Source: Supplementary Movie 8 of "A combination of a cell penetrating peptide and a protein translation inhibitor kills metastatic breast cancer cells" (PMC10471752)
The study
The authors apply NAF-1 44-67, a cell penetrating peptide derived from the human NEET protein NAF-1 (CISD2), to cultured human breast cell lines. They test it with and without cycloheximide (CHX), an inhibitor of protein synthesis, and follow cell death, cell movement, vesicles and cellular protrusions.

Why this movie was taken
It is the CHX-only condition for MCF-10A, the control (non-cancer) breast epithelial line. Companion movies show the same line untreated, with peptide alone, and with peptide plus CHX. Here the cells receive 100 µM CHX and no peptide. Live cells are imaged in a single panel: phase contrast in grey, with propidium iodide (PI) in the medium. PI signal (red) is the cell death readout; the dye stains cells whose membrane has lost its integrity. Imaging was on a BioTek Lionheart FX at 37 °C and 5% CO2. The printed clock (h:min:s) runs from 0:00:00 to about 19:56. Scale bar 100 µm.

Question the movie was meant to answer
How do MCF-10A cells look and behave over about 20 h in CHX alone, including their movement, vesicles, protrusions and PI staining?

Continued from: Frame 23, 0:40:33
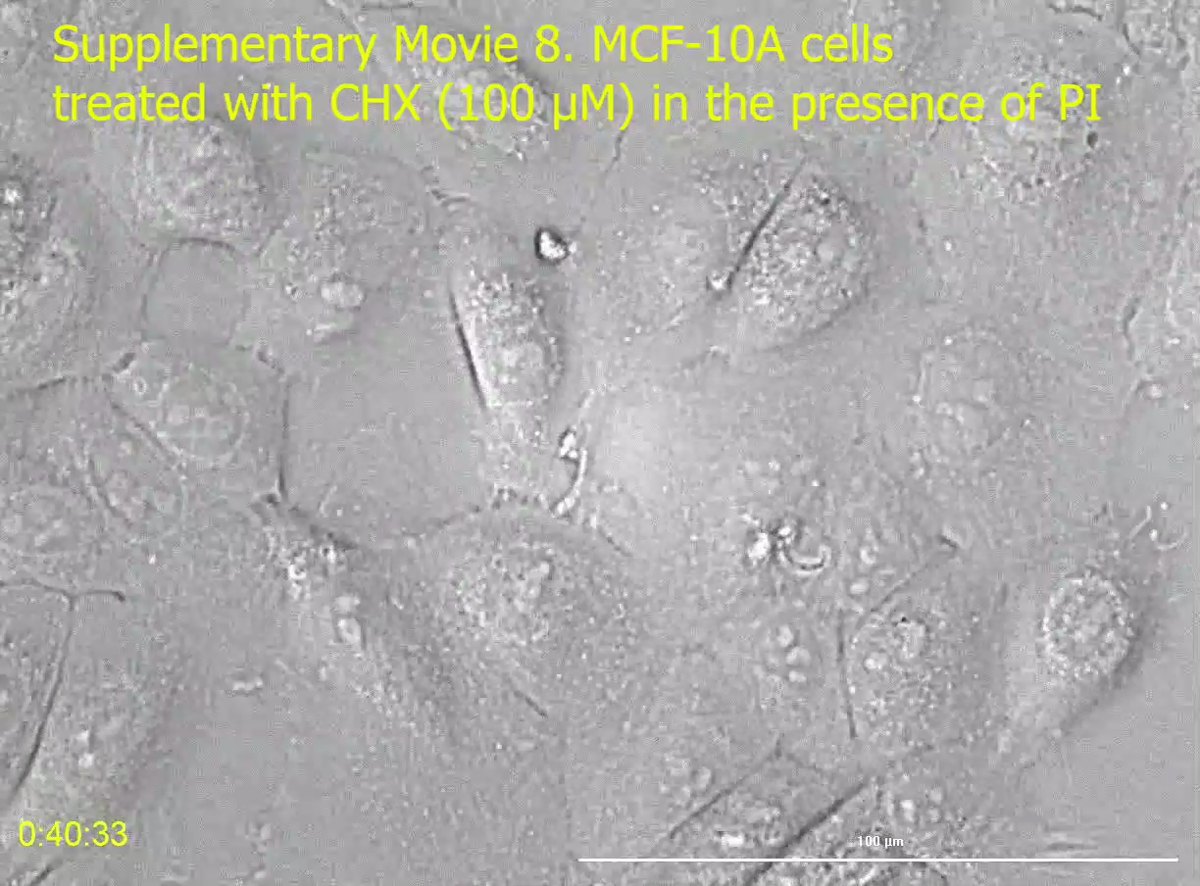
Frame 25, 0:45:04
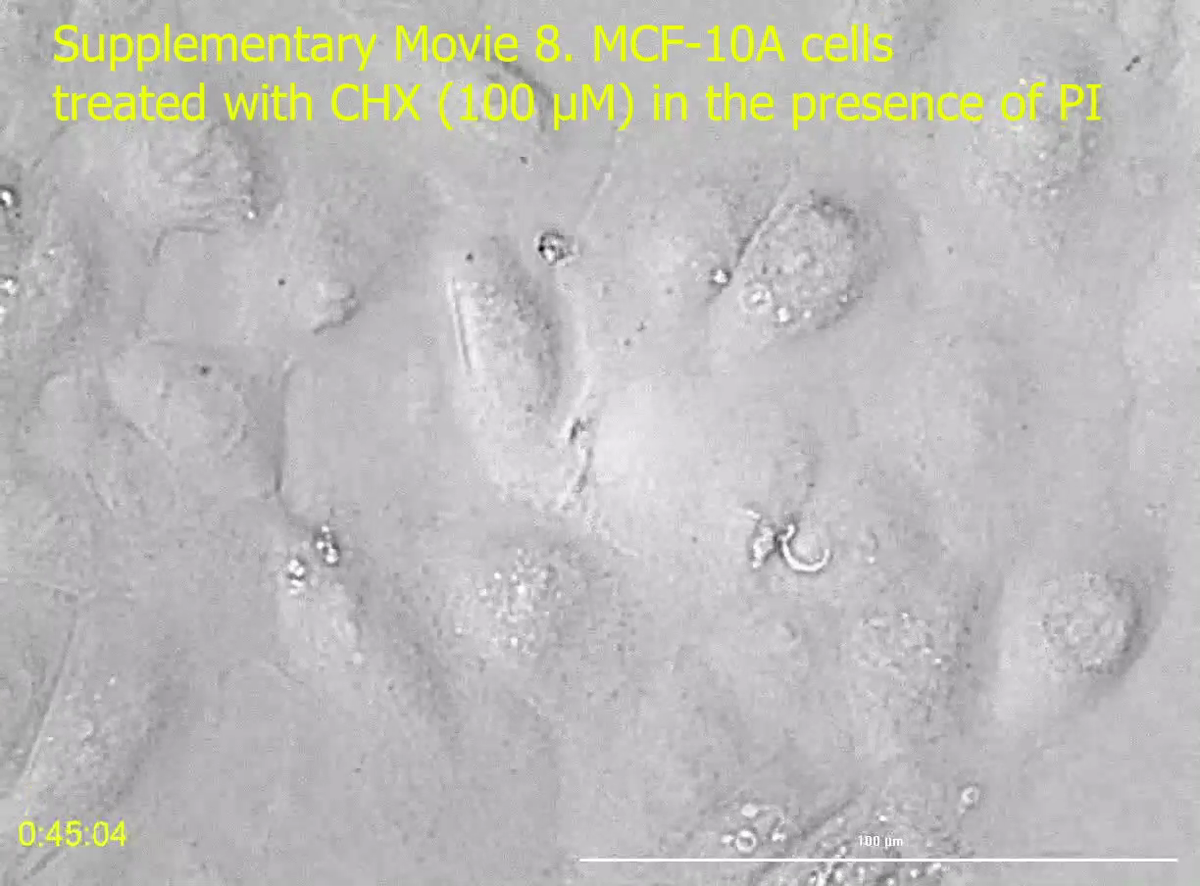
The cells have probably changed little in these four and a half minutes. Nucleoli, thin margins and the ribs at the central cell's base fade together across the field, while raised cell bodies and surface particles stay distinct. Simultaneous loss in so many cells points to a higher focal plane, not to collective retraction or nuclear change. The central cell's taut flank remains almost in place, so its adhesions and cortical tension probably persist; its reversed contrast is optical.

The hooked body between the cells to the right of centre stays crisp as the thin margins blur, which suggests material lying on upper cell surfaces. Ring-like vesicles now stand out in a cell at the lower edge and beside the nucleus of the upper right cell, but they may simply have come into focus, so I would not call this CHX-induced vacuolation. Some earlier appearances and losses of ribs and faint edges may also have been focal.

The domed cell's nucleus holds position, and no PI uptake indicates membrane failure.

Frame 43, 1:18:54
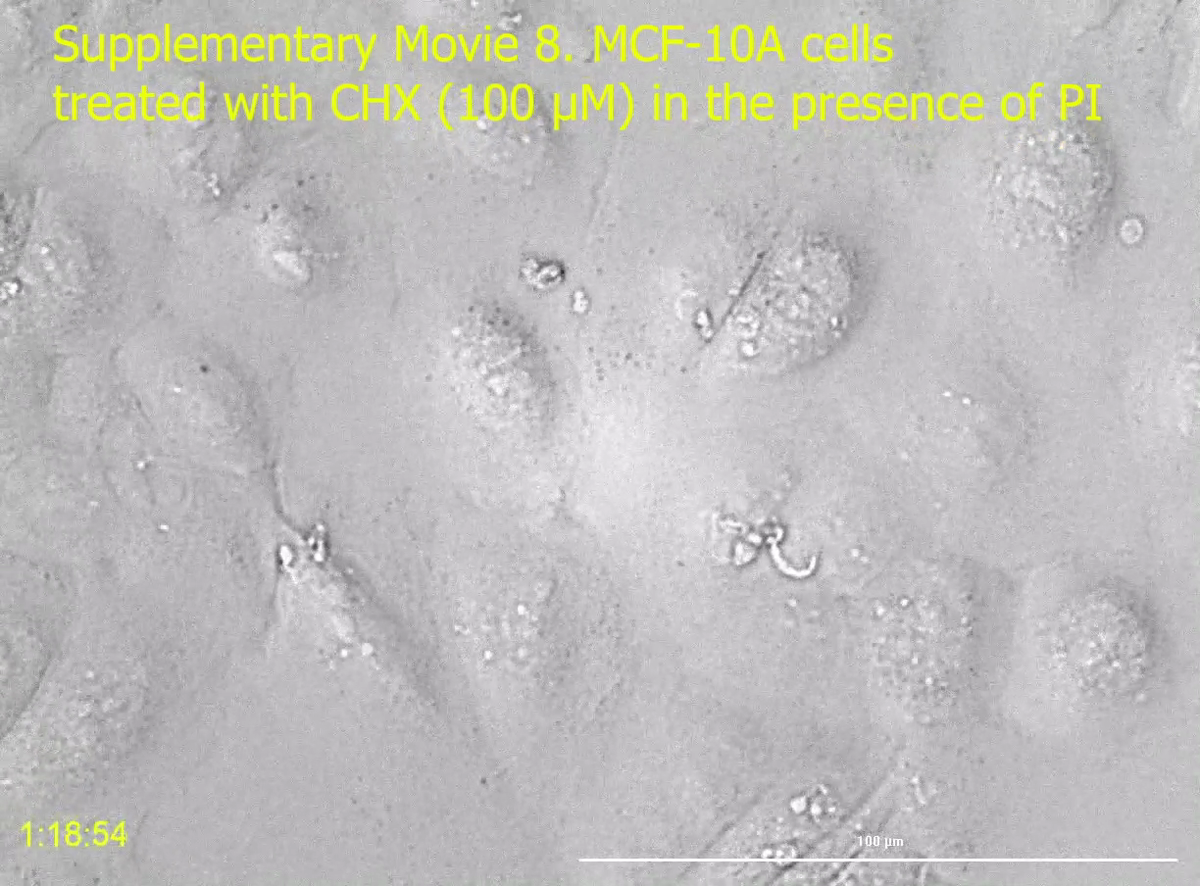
The central cell lets go of its taut flank, and the cell at the right margin turns round. The focal plane stays high throughout, so the missing thin borders elsewhere say little about spreading or retraction. Against that unchanged background, the central cell's steep left flank disappears by about 0:52 and the ribbed margin at its base fades over the next 15 minutes, as expected if tension relaxes and adhesions release. Its organelle-rich centre is left as an oval mound, with any thin lamella around it out of view.

To its left, a narrow border roughly 15 µm long still links a neighbour to the cell bearing the thick process, so that contact persists through the shape changes nearby.

The domed cell, which had crawled leftward, stalls until about 1:00 and then moves about 4 µm back down and to the right, away from its tapered end. The two upper right cells each move about 5 µm downward. The refractile body has separated into two pieces, consistent with debris. Granules are conspicuous in several cells, though the high focus exaggerates them. No PI appears: movement continues behind intact membranes.

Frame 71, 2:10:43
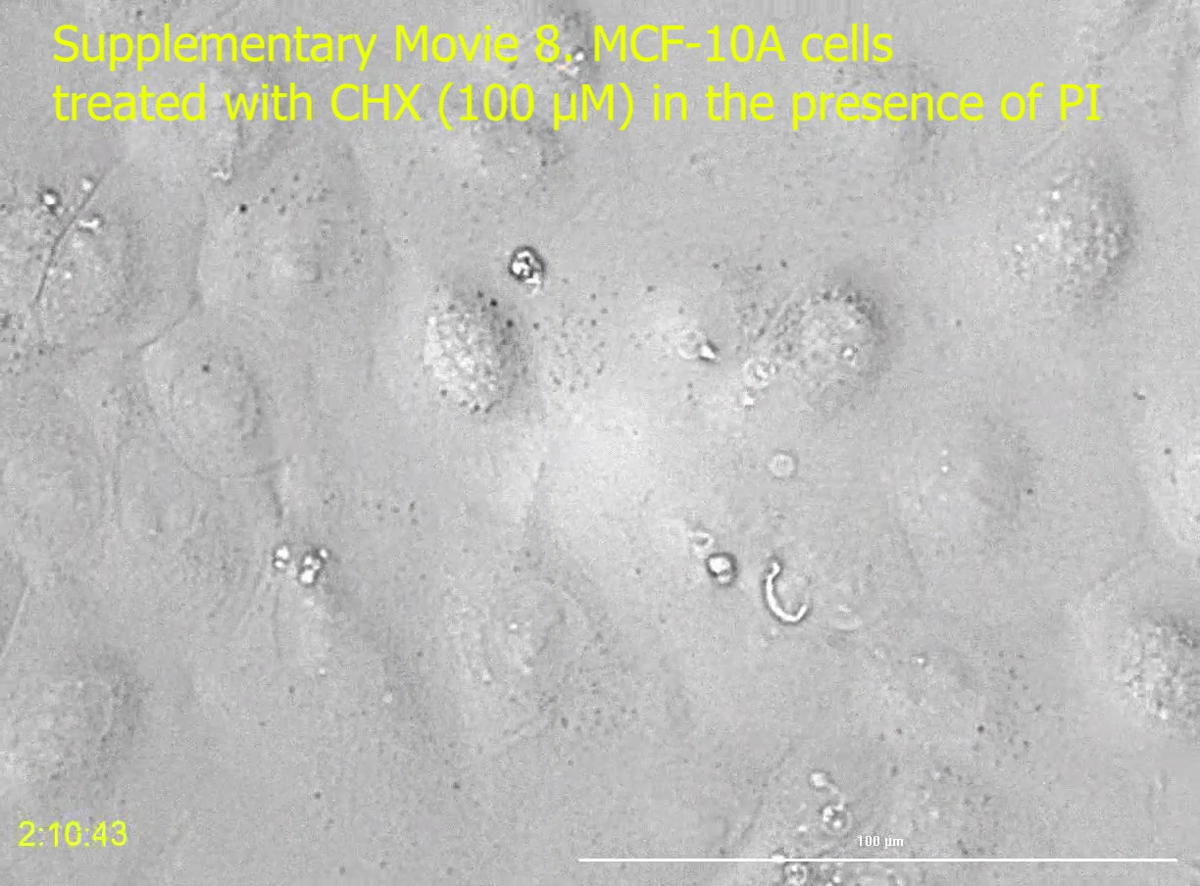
The cells are now clearly relocating on existing motility proteins, each in its own direction. The domed cell continues the reversal it began earlier: its body moves steadily about 10 µm to the right in 52 minutes, away from the end that tapered while it was crawling left. The former leading side has thus become the rear, a change of polarity that needs no new protein. The two right-hand upper cells shift about 8 µm downward while the central cell's body shifts about 6 µm up and to the left, ruling out simple stage drift.

Other cells flatten. The domed cell's left neighbour turns from a granular mound into a low sheet with scattered granules, as expected when adhesions and cortical flow spread the cytoplasm. The thick process fades into a flatter cell, and its thread to the neighbour is mostly lost, so that contact is weaker than I suggested. The central body becomes more compact, mainly after 1:59, perhaps partly through focus.

Ring-like vesicles persist in a cell at the lower edge, but no clear new vacuolation or PI uptake appears: two hours of CHX still leaves motility and membranes working.

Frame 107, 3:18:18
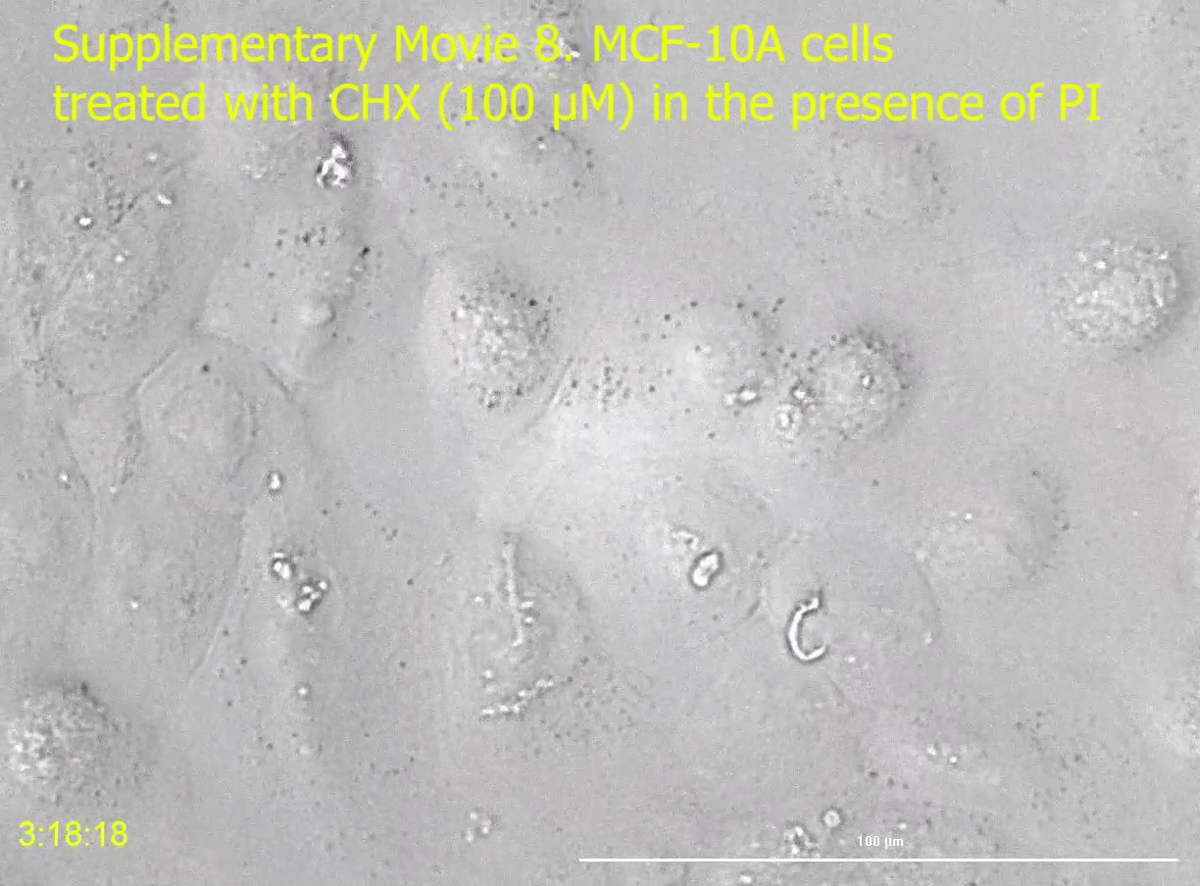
The cells are still crawling about three hours into the recording, and several on the right now move in broadly the same direction. The upper right cell travels about 12 µm downward and to the right, and nearby cells go 7-9 µm the same way. The central cell instead shifts about 5 µm to the right and shows a pale, probably lamellar, margin on its left, while a nucleus on the left moves only about 1 µm. These differing paths argue against stage drift. Neighbours pulling through shared junctions could explain the partial coordination, but that is a guess.

A sharper focal plane at 2:44, lasting a single time point, shows interphase nuclei with nucleoli and fine cell borders crossing the pale area between the central cell and its right-hand neighbours. Thin lamellae probably meet there at junctions, so the missing borders in the frames around it are optical. The patch to the left of the central cell shows no border at that focus and could still be bare or covered by one very thin cell. Beaded strands persist over the cell below, possibly membrane folds, retraction remnants or extracellular material. The domed cell is lost at the field edge, so its migration can no longer be followed.

No PI appears; membranes remain intact and existing proteins still sustain movement and contacts.

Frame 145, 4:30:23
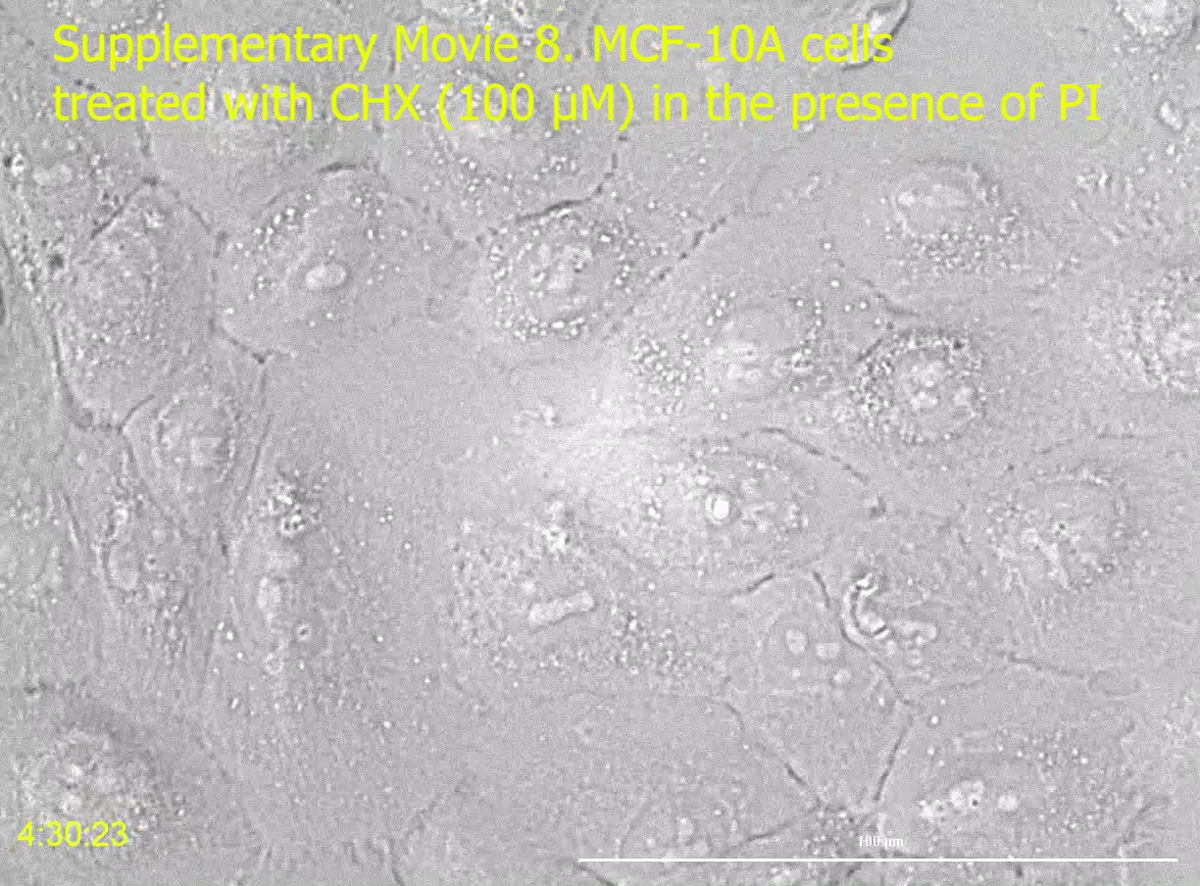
The cells keep crawling within a sheet that is still joined, and the movement is now mostly rightward. Four cells on the right and upper right each travel roughly 11-12 µm in 72 minutes, about 10 µm/h, and the hooked body rides along with them. The central cell goes about 15 µm up and to the right, and its compact mound spreads wider, mainly after 3:52. Nuclei on the left barely move, so this is not stage drift; junctional pulling is possible but unproven.

Over the cell below, the beaded strand shortens into a clump by about 3:45, more like a collapsing fibre or fold than a stable structure.

A lower focal plane in the last 11 minutes reveals near-continuous borders, clear nucleoli and perinuclear granules, probably lysosomes, endosomes or lipid droplets. Their switch from dark to bright is optical, not new vesicle formation. At the left edge, one cell holds several dark, vacuole-like vesicles about 2 µm wide, an exception in this field.

No PI appears, so existing proteins still maintain junctions and membranes.

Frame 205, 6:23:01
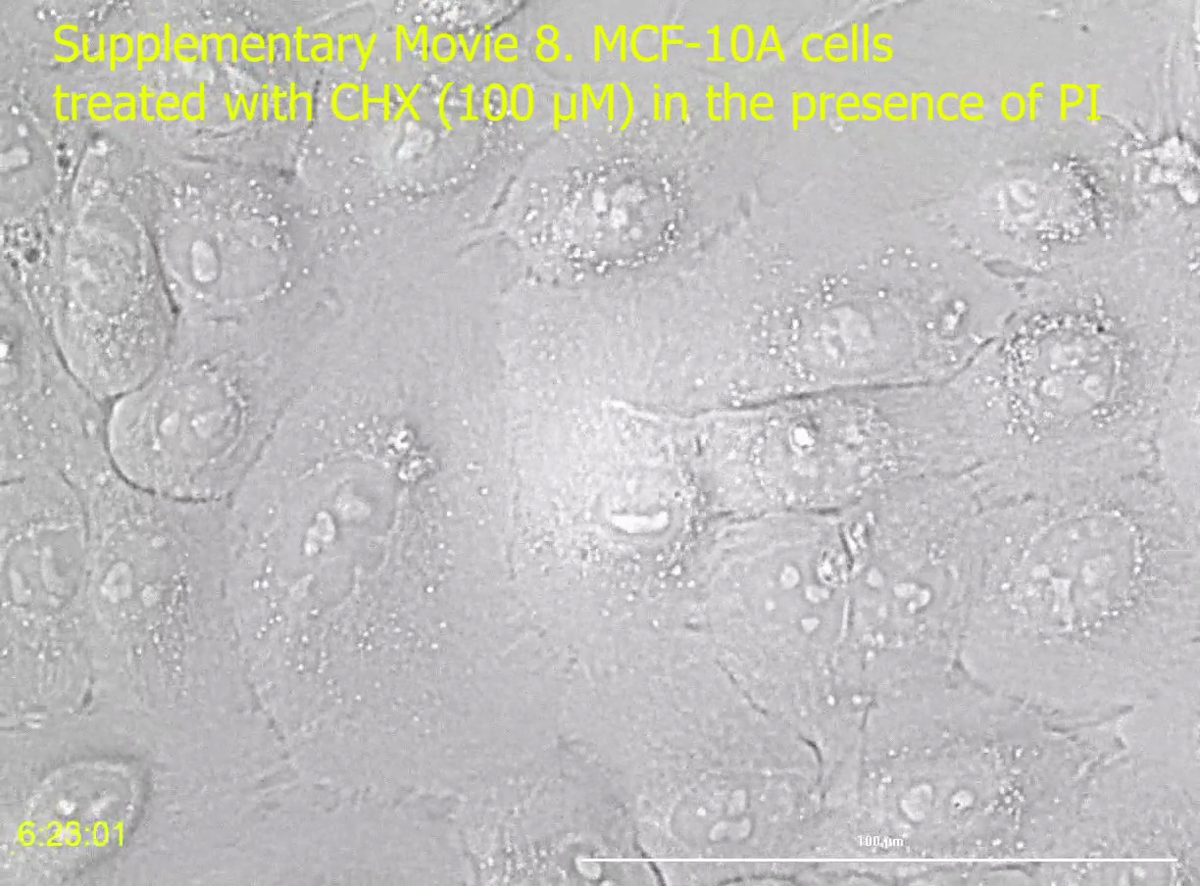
The cells are still crawling efficiently six hours into the recording, and two groups are moving apart. The granule-ringed cell on the right travels about 22 µm rightward, roughly 12 µm/h, and its neighbours 15-20 µm right or up-right. An upper left cell moves about 20 µm left, while a nucleus beneath it moves only about 3 µm, so this is not stage drift. Borders are hard to see in the widening zone between the groups; cells may be stretched thin there, or bare substrate may be opening.

Behind a cell below and to the right of the original central cell, marked by a bright spot over its nucleus, a fine process appears by 5:06, and its tip moves about 25 µm rightward, a good candidate for a trailing tail. The same cell's upper border straightens into a continuous line over 60 µm long, probably a junction drawn taut by actomyosin.

The upper right cell's granules shift from beneath its nucleus to the right side, its direction of travel; organelle repositioning with polarity is likely. The hooked body loses its outline after 5:44, when a cell border comes to cross it, and leaves two bright pieces, favouring loose material or a membrane fold.

A lobed, refractile body at the upper right edge may be debris or a retracting cell. The vacuole-like vesicles at the left edge persist. No PI appears, and no mitotic cell is evident, which blocked cyclin synthesis would explain but does not prove.

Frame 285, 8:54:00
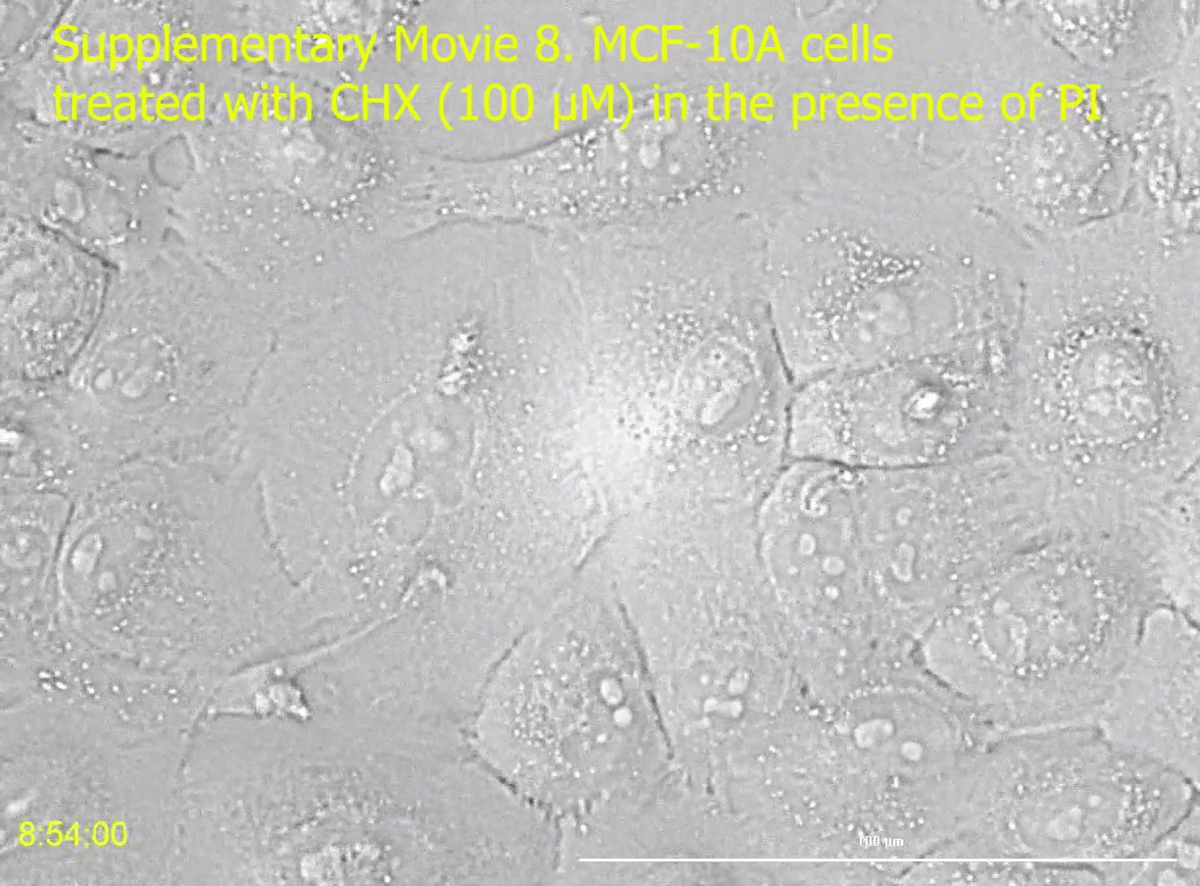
The cells are still crawling nearly nine hours in, though unevenly. The bright-spot cell that bears the fine process moves about 20 µm rightward and its tail-like rear withdraws about 30 µm, supporting the trailing-tail reading. Its follower moves about 25 µm up and to the right, and the two now share a sharp border. Another cell climbs 20-25 µm from below, leaving comb-like, probably retraction, fibres at its rear.

Farther right, the granule-ringed cell and its upper-left neighbour slow to about 3 µm/h. Because others still make roughly 10 µm/h, crowding is likelier than general loss of motility proteins.

A faint border crosses the widening zone between the two groups by 7:39, so thin lamellae still meet there and the substrate is not simply left bare. Below the large cell on its left, a slender process reaches about 40 µm by 8:54, perhaps its dragged tail.

The lobed body at upper right briefly shows a small bright ball, then flattens; blebbing or debris remain possible. Two pieces of the hooked body are still carried along a border. Perinuclear granules persist without obvious vacuolation in the central cells, and no PI appears.

